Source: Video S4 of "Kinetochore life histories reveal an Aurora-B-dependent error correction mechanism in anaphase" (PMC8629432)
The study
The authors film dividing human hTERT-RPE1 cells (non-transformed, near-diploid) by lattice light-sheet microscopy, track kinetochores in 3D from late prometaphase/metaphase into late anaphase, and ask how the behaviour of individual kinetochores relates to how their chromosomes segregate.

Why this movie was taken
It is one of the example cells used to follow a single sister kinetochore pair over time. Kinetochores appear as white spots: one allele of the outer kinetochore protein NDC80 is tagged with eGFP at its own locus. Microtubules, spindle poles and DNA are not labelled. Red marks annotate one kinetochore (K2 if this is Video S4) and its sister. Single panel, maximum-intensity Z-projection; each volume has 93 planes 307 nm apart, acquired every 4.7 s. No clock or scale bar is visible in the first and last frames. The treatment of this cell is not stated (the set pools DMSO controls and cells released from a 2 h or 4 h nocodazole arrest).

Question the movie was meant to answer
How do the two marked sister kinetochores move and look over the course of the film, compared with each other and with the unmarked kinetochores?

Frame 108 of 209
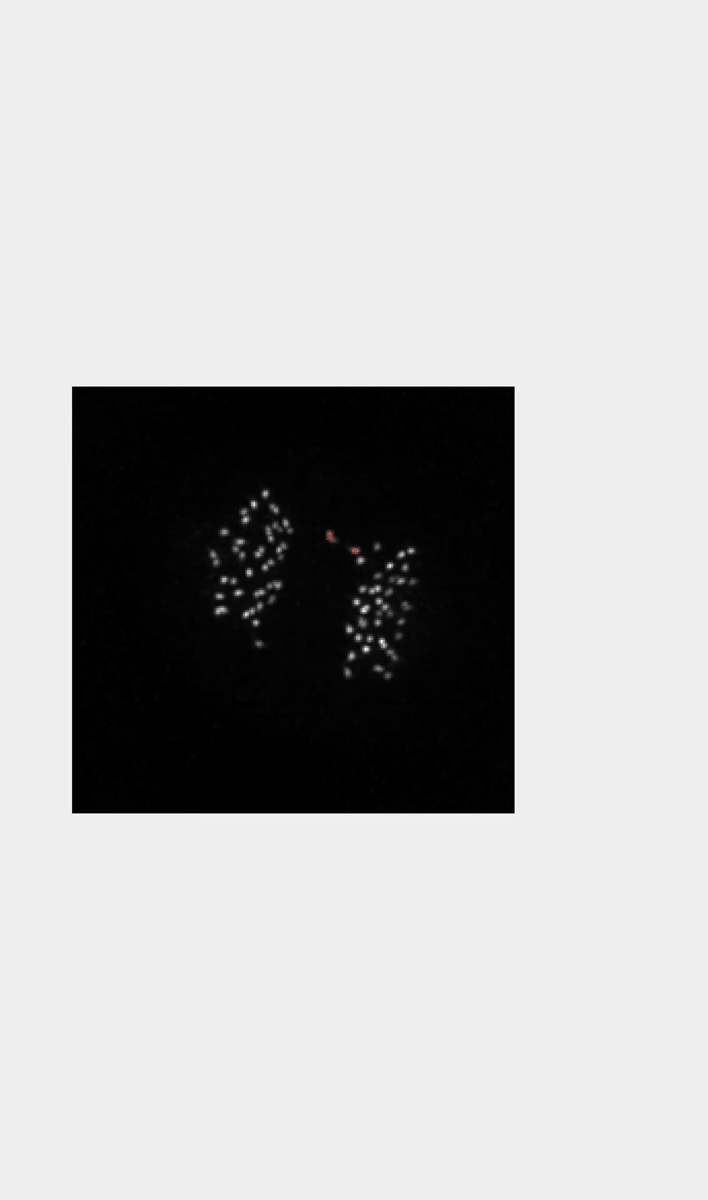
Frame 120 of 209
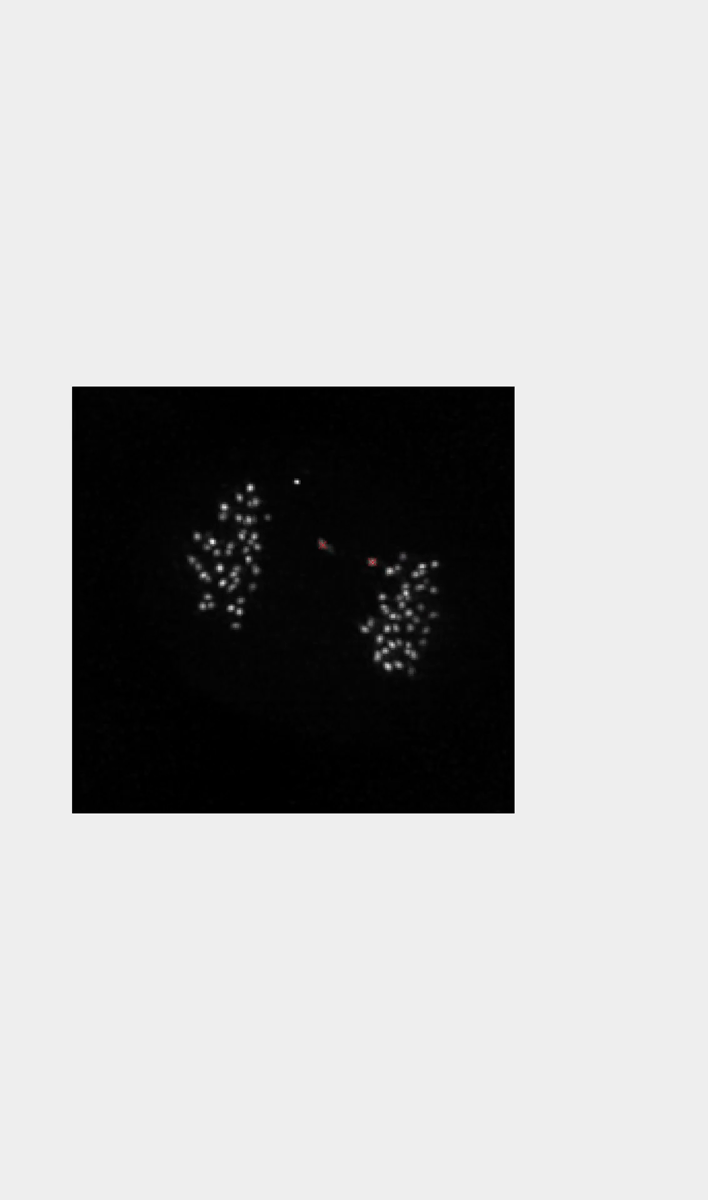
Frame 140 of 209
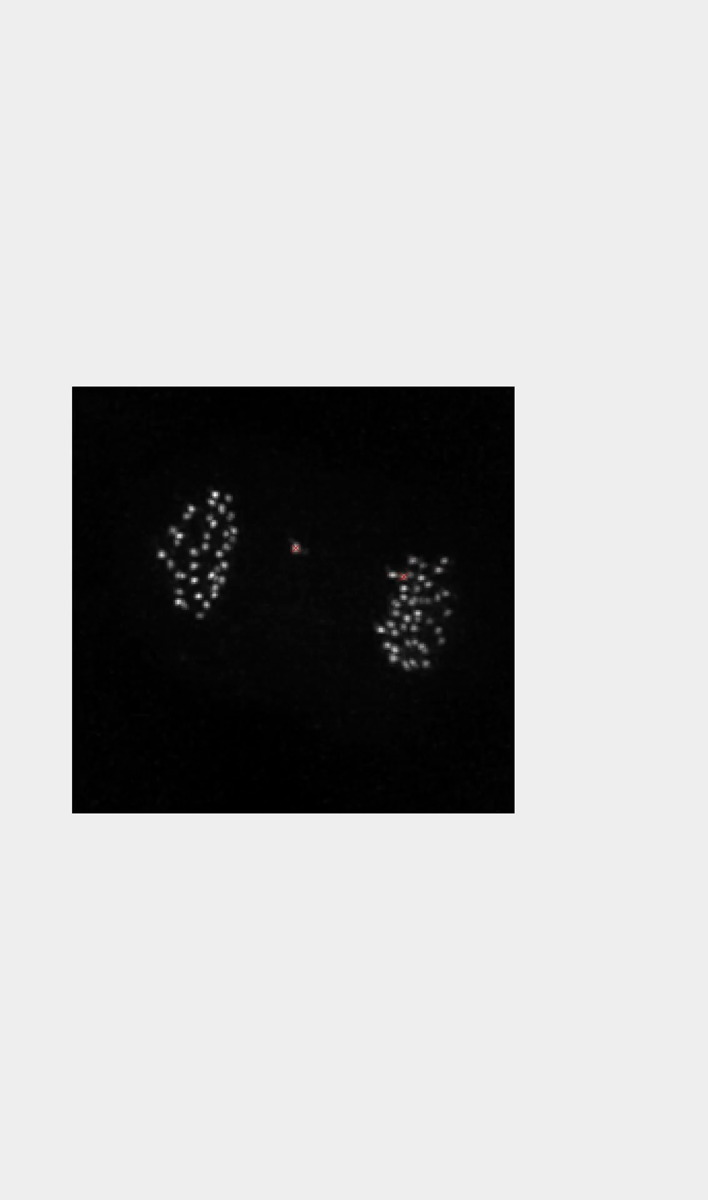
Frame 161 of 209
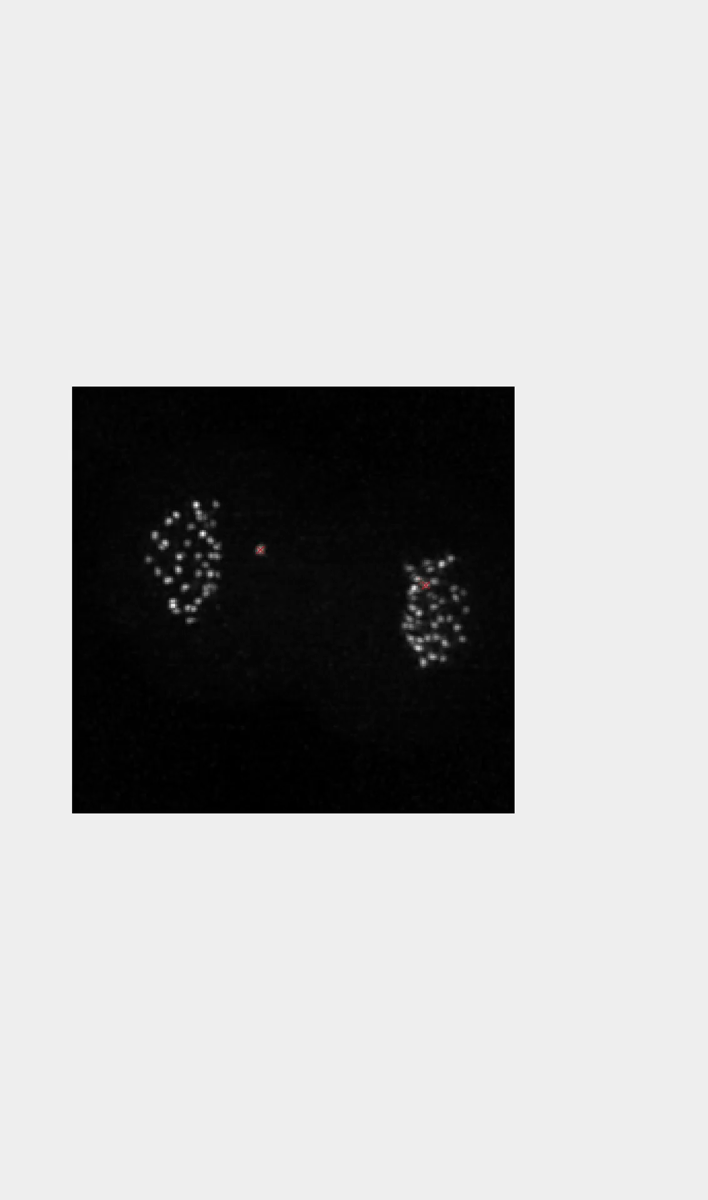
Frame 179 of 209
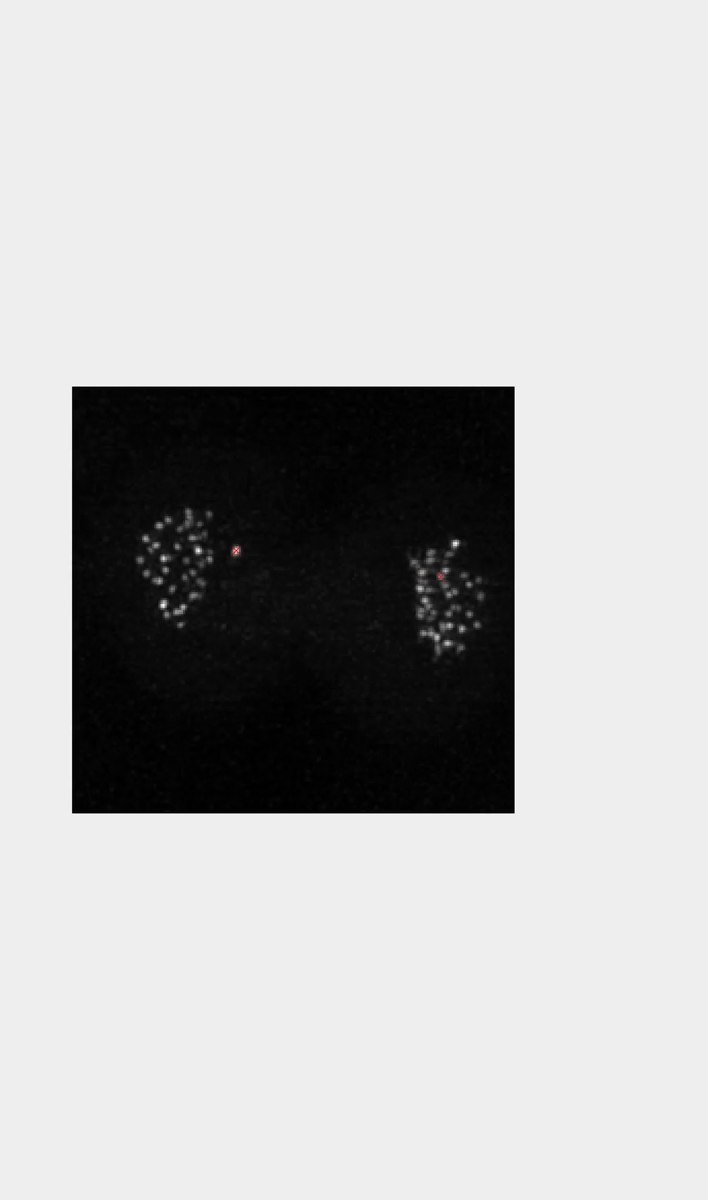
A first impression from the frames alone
The laggard changes from slow creep to faster, sustained movement at about frames 125-137, as its partner reaches its set. The laggard advances very little up to about frame 125, moves distinctly faster by frames 131-137, and then keeps a similar, slowly declining pace. The change falls close to the time its NDC80 tail weakens and its partner joins the other set's trailing edge. It does not coincide with the partner's departure at about frame 113. This looks like a change of state, such as partial loss of wrong-pole microtubules or release of a chromatid-arm tether, followed by steady fibre shortening. It refines the smooth-win reading in the notes. Basis: the speed change is seen; the coupling and mechanism are inference from one cell.

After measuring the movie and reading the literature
Lagging chromosome restarts as its stretch relaxes
In this one dividing cell a lagging kinetochore almost stalls for nearly two minutes and then moves about five times faster toward its own set while its stretched tail shrinks; the paper already plots this pause and restart and shows what appears to be the same kinetochore stretching and recoiling.

When sister chromatids part, a kinetochore gripped from both poles can be left behind. This film follows one. The first reader saw it change from creeping to sustained movement at about the time its tail faded and its partner rejoined the other set.

What could not be tested comes first. Microtubules and DNA are invisible here, this is one stretched laggard in one cell, and neither of the two other films with a marked laggard shows restart with tail loss. Video S2 has no restart; Video S3 may have one in an unstretched kinetochore, but a smooth change is not excluded.

The speed change itself is real (1 of 1). Relative to the mid-point between the sets, the laggard crept at 0.35 px/frame, then moved at 1.64, changing at frame 134 (95% 132.5-135.5); smooth curves fitted worse. The spot's poleward edge gave the same answer, so losing a tail did not shift the result. Two measures speak for a softer change: in image coordinates, and in distance to its own set, a cubic fits better. An honest range is frames 128-136. The laggard had moved poleward before frame 110, stalled as its partner left, and then restarted.

The tail, which is kinetochore protein, shrank over an overlapping window. My first tail measure gave a step at 134; three others put the mid-point at 135-136, within 130-138.5, and do not show it to be abrupt. The partner slowed at 139, after the restart in the spindle frame, so its arrival is an unlikely trigger, though one measure overlaps.

Weakening of the wrong-pole hold is the best explanation (about 0.8), whether by detachment (about 0.5) or by changed force balance. A chromatid tether is less likely but not excluded. I had written that sister separation showed no kink; a direct test found one at 132.5. The partner alone shows none, so the kink is mainly the laggard's own movement, but a small partner jump cannot be ruled out.

The source paper already has this. Figure 4G plots the same pair in three dimensions, flat from about 170 to 270 s and then moving steadily, with laziness peaking near 290 s. Figure 6A, with matching stills, shows stretch growing to 244 s and receding. Figure S6 shows a fixed stretched kinetochore attached to both poles, Figure 7H draws the model, and the Discussion states that stretched kinetochores recoil and move to the pole as wrong attachments are lost. What remains is a fitted time from one kinetochore: a confirmed observation, already explained.

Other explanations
1. Force balance shifts without detachment (included in the 0.8): about 0.3. The authors do not rule it out. Same predictions here; cannot be separated.
2. Release of a chromatid-arm tether: about 0.12. My first statement that sister separation has no kink was wrong: it does (hinge 132.5, 2.66 to 3.73 px/frame). Most or all of it comes from the laggard: the partner itself has no hinge there (a straight line fits better), though 2.05+/-0.20 to 2.43+/-0.29 leaves a small jump possible. For: the laggard stalls when the sister leaves. Against: the tail is kinetochore protein. DNA not labelled.
3. Partner's arrival triggers it: about 0.05. Arrival (139) follows the laggard's change in the spindle frame (134) by about 24 s, but the distance-to-opposite-set hinge (136.5, 134.5-139) overlaps it, and the partner is already beside other spots from about 127.
4. Measurement artefact: about 0.03. Spot edge and the published 3D trace agree.
Separate question, not exclusive: smooth acceleration rather than a discrete switch, about 0.2.

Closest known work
Nearest: PMC8629432 (source, opened): same pair, pause, restart, recoil and explanation. Left as new: only a fitted time for the restart (1 laggard) and that the partner slows later.
PMC5966435 (opened, passages): fewer kinetochore microtubules slow anaphase A and increase merotelic laggards in RPE1; tug-of-war model. No within-anaphase restart in the passages read.
PMC8595645 (opened, passages): midzone Aurora B gradient on Dsn1; could not demonstrate the Ndc80 phosphorylation, so it leaves detachment open. No single-laggard kinetics in passages read.
PMC8595644: tried, not in the open collection. PMC6680117: abstract only, laggards in mouse eggs mostly resolve. Cimini 2004: cited by the source, not opened.

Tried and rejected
Claim withdrawn: 'no kink in sister separation at 133' (a check shows one at 132.5). Claim narrowed: 'simultaneous within 1-1.5 frames' (other tail measures give mid-points 130-138.5). Centroid artefact rejected by the spot edge. S3 frames 115-140 are one frozen frame and were excluded; its axis fit fails before about frame 100 and the own-set distance was recomputed. S2 hinge over 66-105 is a slowing at 97, not a restart. Tests that could not be run: microtubule or DNA labelling, the 3D stacks, other stretched laggards (14 in the paper).

